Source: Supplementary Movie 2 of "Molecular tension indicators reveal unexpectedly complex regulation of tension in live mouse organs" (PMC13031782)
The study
The authors build tension indicators that do not rely on FRET. A circularly permuted EGFP with an elastic spider-silk-type linker is inserted into a force-bearing protein, here αActinin, an actin crosslinker. Its green fluorescence dims as tension on the molecule rises. mCherry, fused to the C-terminus, reports how much indicator is present. The indicators are tested in cultured cells and knock-in mice.

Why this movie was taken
To follow tension on αActinin in filopodia, thin actin-based cell extensions. It shows live filopodia of an NIH3T3 mouse fibroblast expressing the αActinin indicator; no drug is mentioned. It is a single panel, showing only the computed tension ratio, red (mCherry) divided by green (sensor). The colour bar runs from 0 (dark blue) through green and yellow (about 1) to red, pink and white (2); higher values mean more tension per αActinin molecule, not more protein. One frame was taken per minute, played at 8 frames per second; no clock is printed. Scale bar 10 µm.

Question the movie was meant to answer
How is tension on αActinin distributed within filopodia, and does it change over time?

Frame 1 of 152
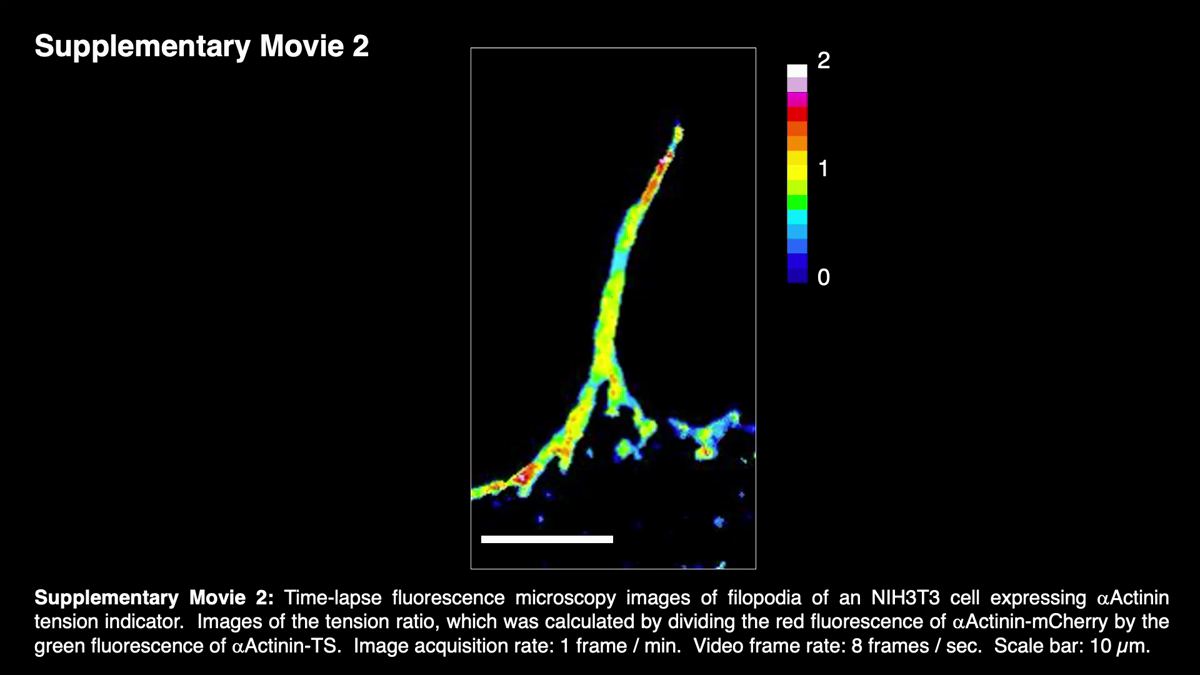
ΑActinin is an antiparallel dimer that bridges neighbouring actin filaments, so it bears load whenever those filaments are pulled relative to one another. In filopodia generally, actin assembles at the tip while the bundle flows rearward. Adhesions resist that flow and myosin pulls on the bundle from nearer the cell body, so a crosslinker's load should depend on where it sits and on what is anchored nearby. The indicator reads this load per molecule, since dividing mCherry by the tension-dimmed EGFP largely cancels differences in protein amount. The movie asks whether that load is uniform along the filopodium and whether it holds steady.

At the start, αActinin tension is already patchy. The main process runs roughly 20 µm from a branch point to its free end, and most of its shaft sits near a ratio of 1. Molecules in a stretch just behind the tip carry more, about 1.3 to 2, while a short mid-shaft segment drops to about 0.6. The longer basal branch bears two small spurs. Another highly loaded spot lies where the outer spur joins it, perhaps an adhesion or a junction where bundles pull against each other, while the inner spur, nearer the branch point, carries only about 1.1. A separate small branched piece is mostly low. The cell body is not identifiable, and ratios in the thinnest, dimmest parts are less reliable.

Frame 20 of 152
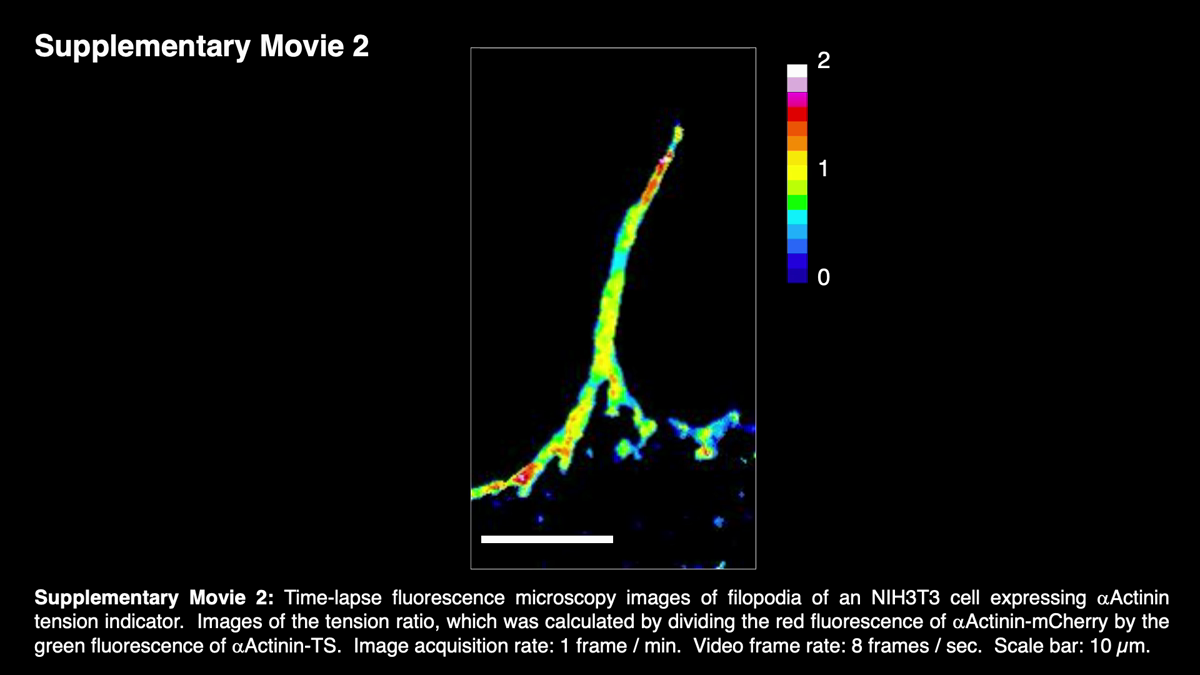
ΑActinin tension shows no change here: the loaded stretch behind the tip, the relaxed mid-shaft segment and the hot spot at the outer basal spur all keep their ratios, and the filopodium neither grows, retracts nor bends. This should not be read as 19 minutes of steady tension. Even the ragged edges and isolated noisy specks repeat, whereas a fresh image each minute would differ at least in noise, so this is one acquired image held over many video frames, and no new minute of the cell's life is shown.

The interval therefore says nothing yet about whether the load persists. A truly stable pattern would be informative, because in other cells αActinin exchanges on actin within seconds to minutes, so a lasting hot spot would mean that new crosslinkers keep arriving at a site where force is maintained, perhaps by an adhesion. That test has to wait for frames in which the cell visibly moves on.

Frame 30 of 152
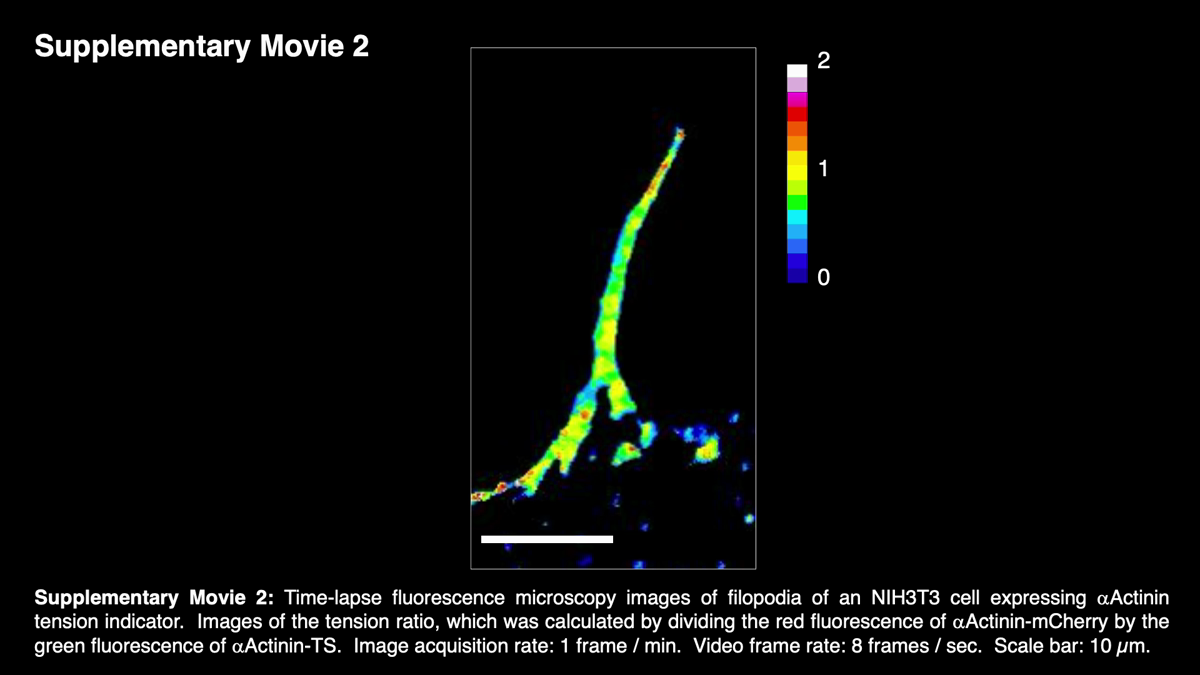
ΑActinin tension is now redistributing within a filopodium that keeps its length. The tip stays in place, yet molecules in the stretch behind it relax from about 1.3–2 to mostly 1–1.4, though still more loaded than the mid-shaft, where the low-tension region becomes less sharply confined. At the outer basal spur, the hot spot first persists as an elongated patch, then falls to about 1. A low-tension segment (about 0.5) appears just below the branch point, beside a small loaded focus.

Load can therefore change without visible extension or retraction, probably as local adhesions or myosin pulling change, although αActinin exchange between differently loaded filaments could contribute. The side branch loses its thin connection to the outer pieces, suggesting remodelling or retraction, but thin parts may simply have dropped out of focus or below threshold.

Only two new images appear in this interval, with identical frames between them. At the stated one image per minute these shifts take about two minutes, so load is redistributed within a minute or so rather than drifting slowly.

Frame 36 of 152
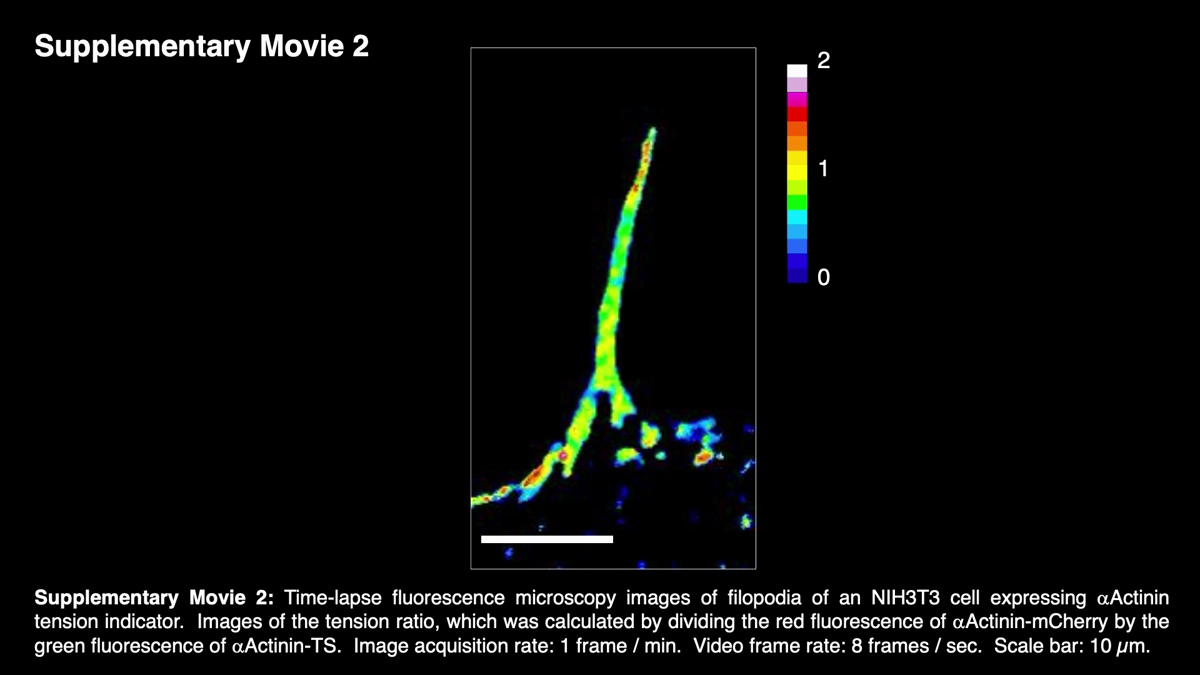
The filopodium now pivots and straightens: its distal third swings about 2 µm sideways, mostly between one image and the next, and the mid-shaft bend largely disappears while total length hardly changes. The outer bundle is therefore not held at its earlier position. Perhaps a lateral attachment let go and the stiff, crosslinked bundle sprang straight, or the bundle was turned from its base.

αActinin in the stretch behind the tip stays loaded (about 1.2–1.6) and travels with the shaft, so the earlier relaxation did not last. This weakens the idea that a fixed adhesion beneath that stretch sets its load and favours stress within the bundle, although motion between channel exposures could distort ratios in so thin a part.

At the base, the low segment below the branch point recovers to about 0.9. The outer spur first falls to about 0.8, then reloads as an elongated patch near 1.4, and this return to the first hot site suggests a preferred site of force transmission, probably an adhesion or bundle junction. A second focus, about 1.7, appears at the inner spur, which carried little load before, so more than one such site exists.

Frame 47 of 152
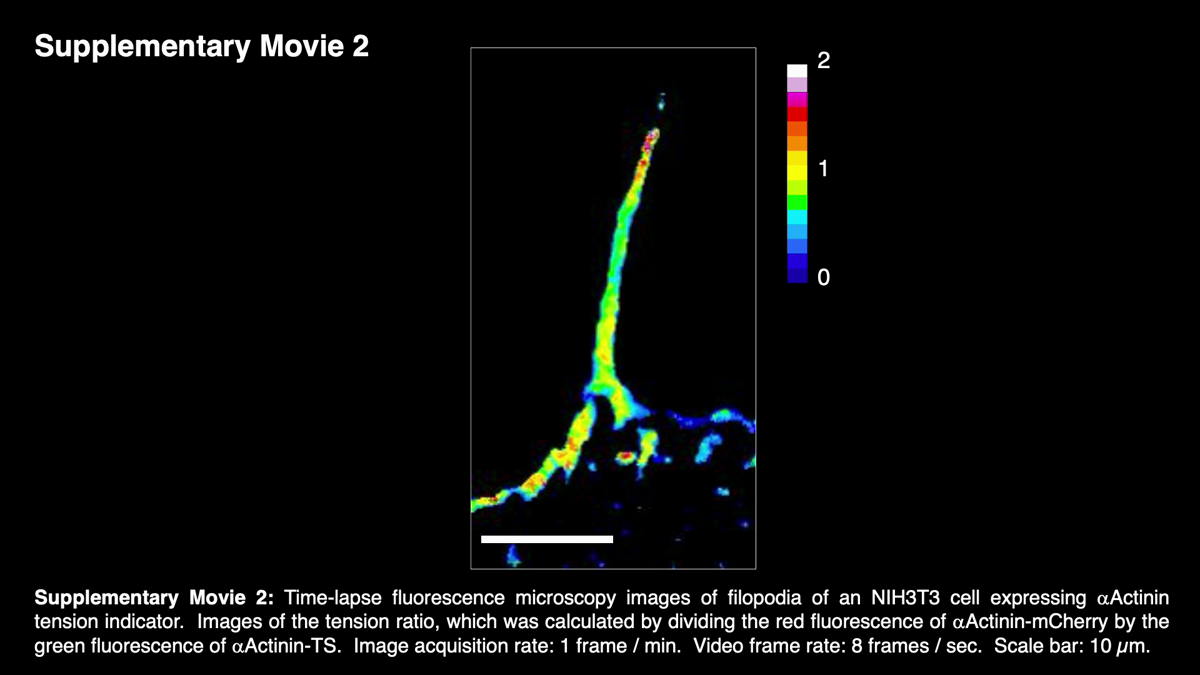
ΑActinin keeps a graded load along the filopodium, now that it has stopped swinging: molecules near the tip carry about 1.3–1.9, mid-shaft ones about 0.6–0.8, and those at the base about 1. Because the tip zone stays loaded after the movement ends, motion between exposures is unlikely to explain it. Faint specks about 2 µm beyond the tip could be a thin extension, but they appear only at the end.

Along the longer basal branch, load shifts between the two spurs. The inner spur focus fades, the outer spur eases and then reaches about 1.5 again, and finally the outer eases as the inner partly recovers. Force therefore seems to pass between recurrent anchors or bundle contacts. Where this branch meets the shaft, αActinin drops to about 0.1–0.4 and the link narrows, so little force may now cross it, although its signal is also dim.

Beside the short branch, scattered pieces become a nearly continuous thin strand at about 0.2–0.5, so the earlier lost connection need not have been retraction. The strand and branches may trace the cell margin, with little load on the strand's αActinin, although such dim signal makes the ratio uncertain.

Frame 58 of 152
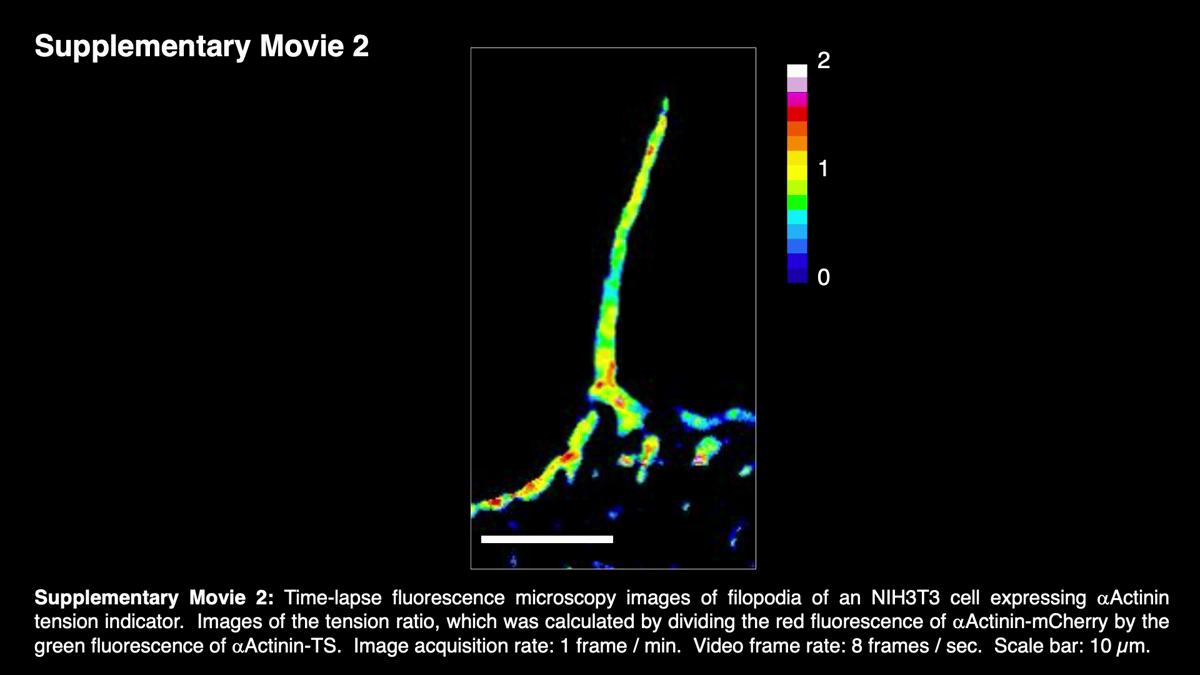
ΑActinin load is shifting from the tip toward the base. The specks beyond the tip now join the shaft, so they were probably a thin distal extension; because its outermost point barely moves, the extra 1–2 µm of visible shaft reflects filling in more than rapid outgrowth. Crosslinkers in this stretch read only about 0.7–1, and those behind it relax from about 1.3–1.9 to mostly 1–1.2. Perhaps more αActinin now shares the load, or tip traction has eased, but dim signal and thresholding limit this reading.

The least-loaded segment (about 0.5) now lies closer to the base, so no fixed structure seems to define the mid-shaft low.

At the base, loaded foci appear within the short branch and then at the branch point, reaching about 1.5–1.8, while the link to the longer branch thins to a dim sliver at about 0.1–0.5. The shaft is probably coming to pull mainly through the short branch. The inner spur focus eases and then returns at about 1.5, supporting an intermittently loaded but preferred site, probably an adhesion or bundle junction pulled by myosin. The marginal strand, still low, breaks near the short branch.

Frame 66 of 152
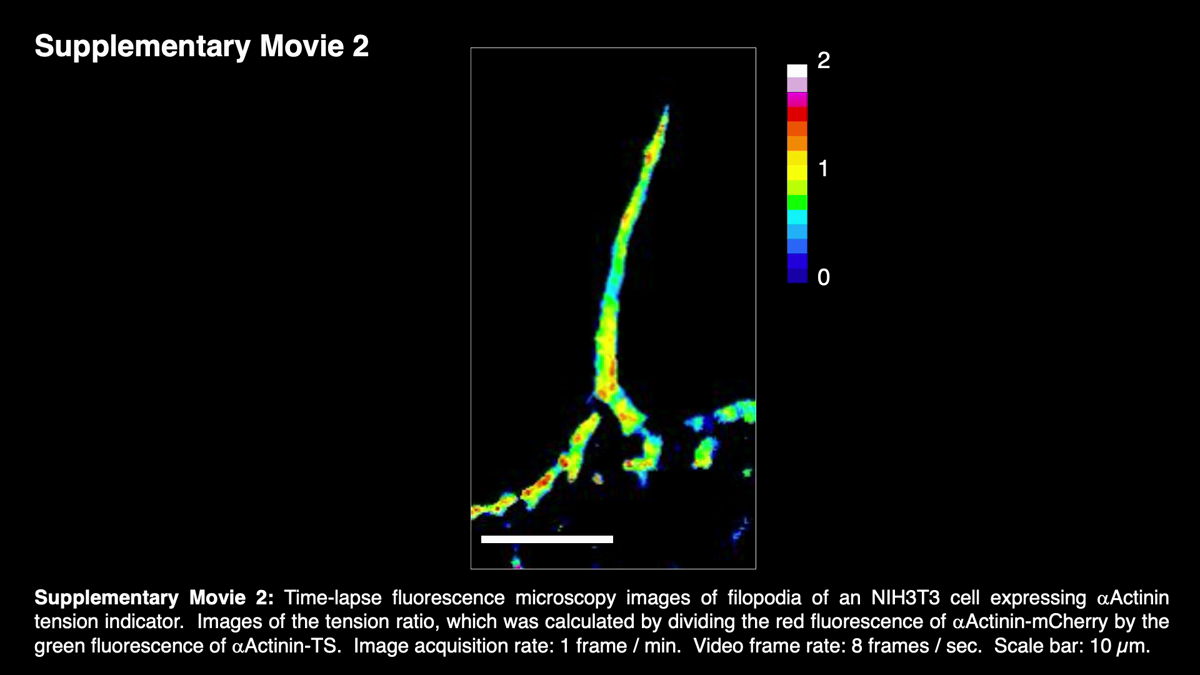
The filopodium's shaft loses its visible link to the longer basal branch, leaving a gap of about 0.2 and then 0.7 µm, while it keeps its length and position and stays joined to the short branch. The connecting bundle may have detached or thinned, unless it merely left the focal plane.

αActinin near the base is now loaded along a longer stretch. The strong foci at the branch point (about 1.5–1.8) ease to about 1.3, and molecules along one side of the lowest shaft rise to about 1.3–1.4. Traction at the base is probably being shared along part of the bundle, although uneven overlap of the two channels could exaggerate a one-sided streak.

The mid-shaft low partly recovers to about 0.7, then returns at about 0.5–0.6 in nearly the same place, extending slightly toward the tip. Rearward actin flow alone would carry such a pattern toward the base, at nearly 2 µm per minute in HeLa filopodia [PMC6689027], so local mechanics probably matter more.

On the longer branch, load persists at both spurs, so it does not depend on the visible link to the shaft, while the outermost part eases and then partly recovers. The short branch rejoins its outer piece, so its earlier break was more likely dim signal or focus than retraction.

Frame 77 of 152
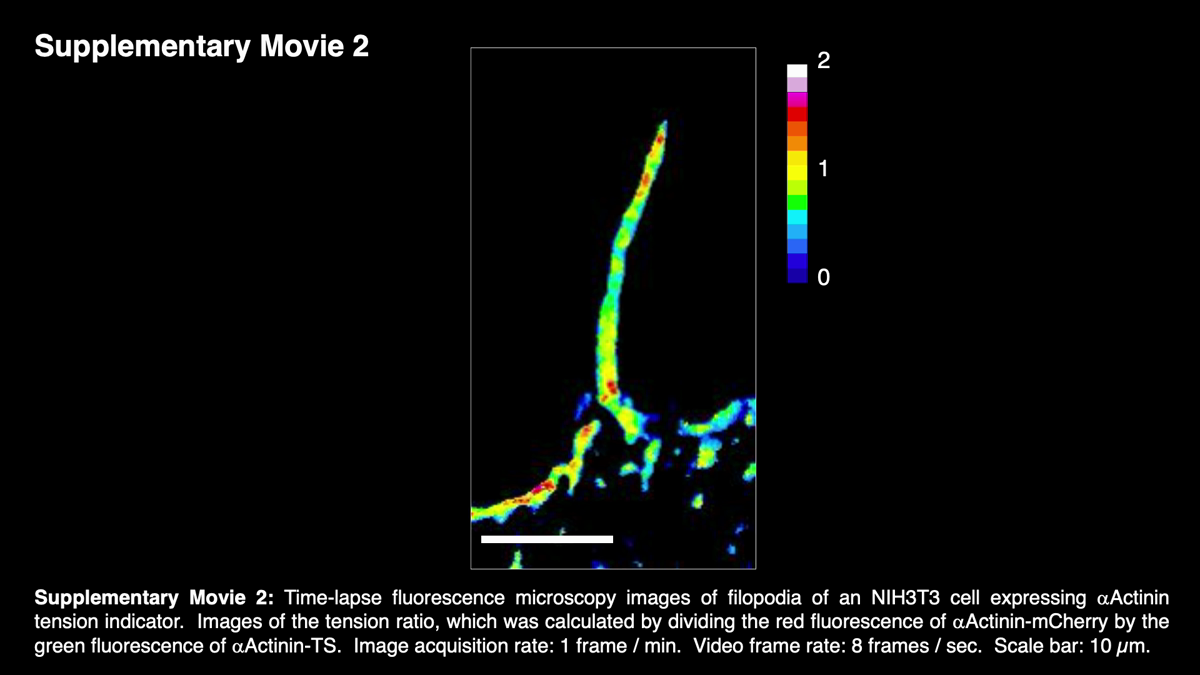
ΑActinin tension now rises and falls at both ends of the filopodium while the mid-shaft stays less loaded. Foci behind the tip and at the branch point reach about 1.5–1.6, relax to about 1–1.2, then return together, each step taking about a minute, so frame 58's tip-to-base shift was not a lasting transfer. The bundle may be pulled intermittently between distal and basal anchors. The mid-shaft falls to about 0.5–0.6 as the ends reload, so a uniform change in channel brightness cannot explain this, though noise may contribute to the smallest foci.

The tip withdraws gradually by about 1 µm while the branch point stays put, suggesting slight retraction, unless the thin end merely fell below threshold.

A thin, low-ratio strand (about 0.3–0.5) briefly bridges the shaft and the longer branch, then the gap reopens to about 1 µm, so the two share at most a weak link. On the longer branch, inner spur load eases and the outer spur reaches about 1.6–1.8 as the branch becomes continuous, consistent with force shifting between attachments. The outer pieces of the short branch fragment and drop to about 0.5–0.8, so their load was also transient, while the part joined to the shaft stays near 1.

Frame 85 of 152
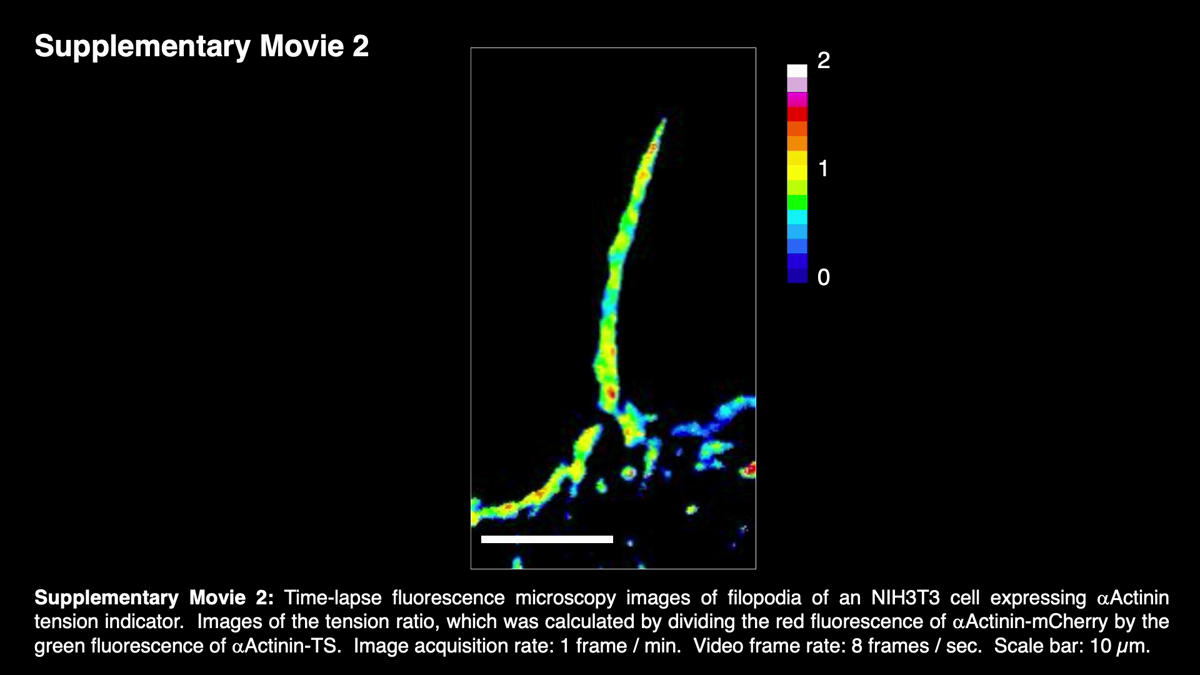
ΑActinin load evens out along the filopodium and then becomes graded again, while the lower end of the shaft hardly moves. The tip foci relax from about 1.5 to 1 as the mid-shaft rises to about 0.7–0.8. A mid-shaft segment then falls back to about 0.5–0.6, while the branch-point focus, briefly down to about 1.3–1.4, recovers to about 1.5. The outer 3 µm behind the tip recovers too, to about 1.3, close to its level before. Tip and base therefore ease and reload together again, which fits the idea of pulling between a distal and a basal anchor. The base eases less, and is probably the steadier site of force transmission, perhaps because adhesions or myosin act there.

The tip shortens slightly, then regains its earlier reach, so frame 77's withdrawal was not sustained retraction and may partly reflect detection of the thin end.

The shaft's junction with the short branch narrows to a thin neck, so its remaining basal link is weakening. On the longer branch, load leaves the outer spur, appears briefly at the inner spur (about 1.7), then settles to about 1–1.3, again consistent with transient attachments. The short branch joins up, then fragments. The marginal strand drops to about 0.2–0.4, suggesting unloading, although its dim signal limits confidence.

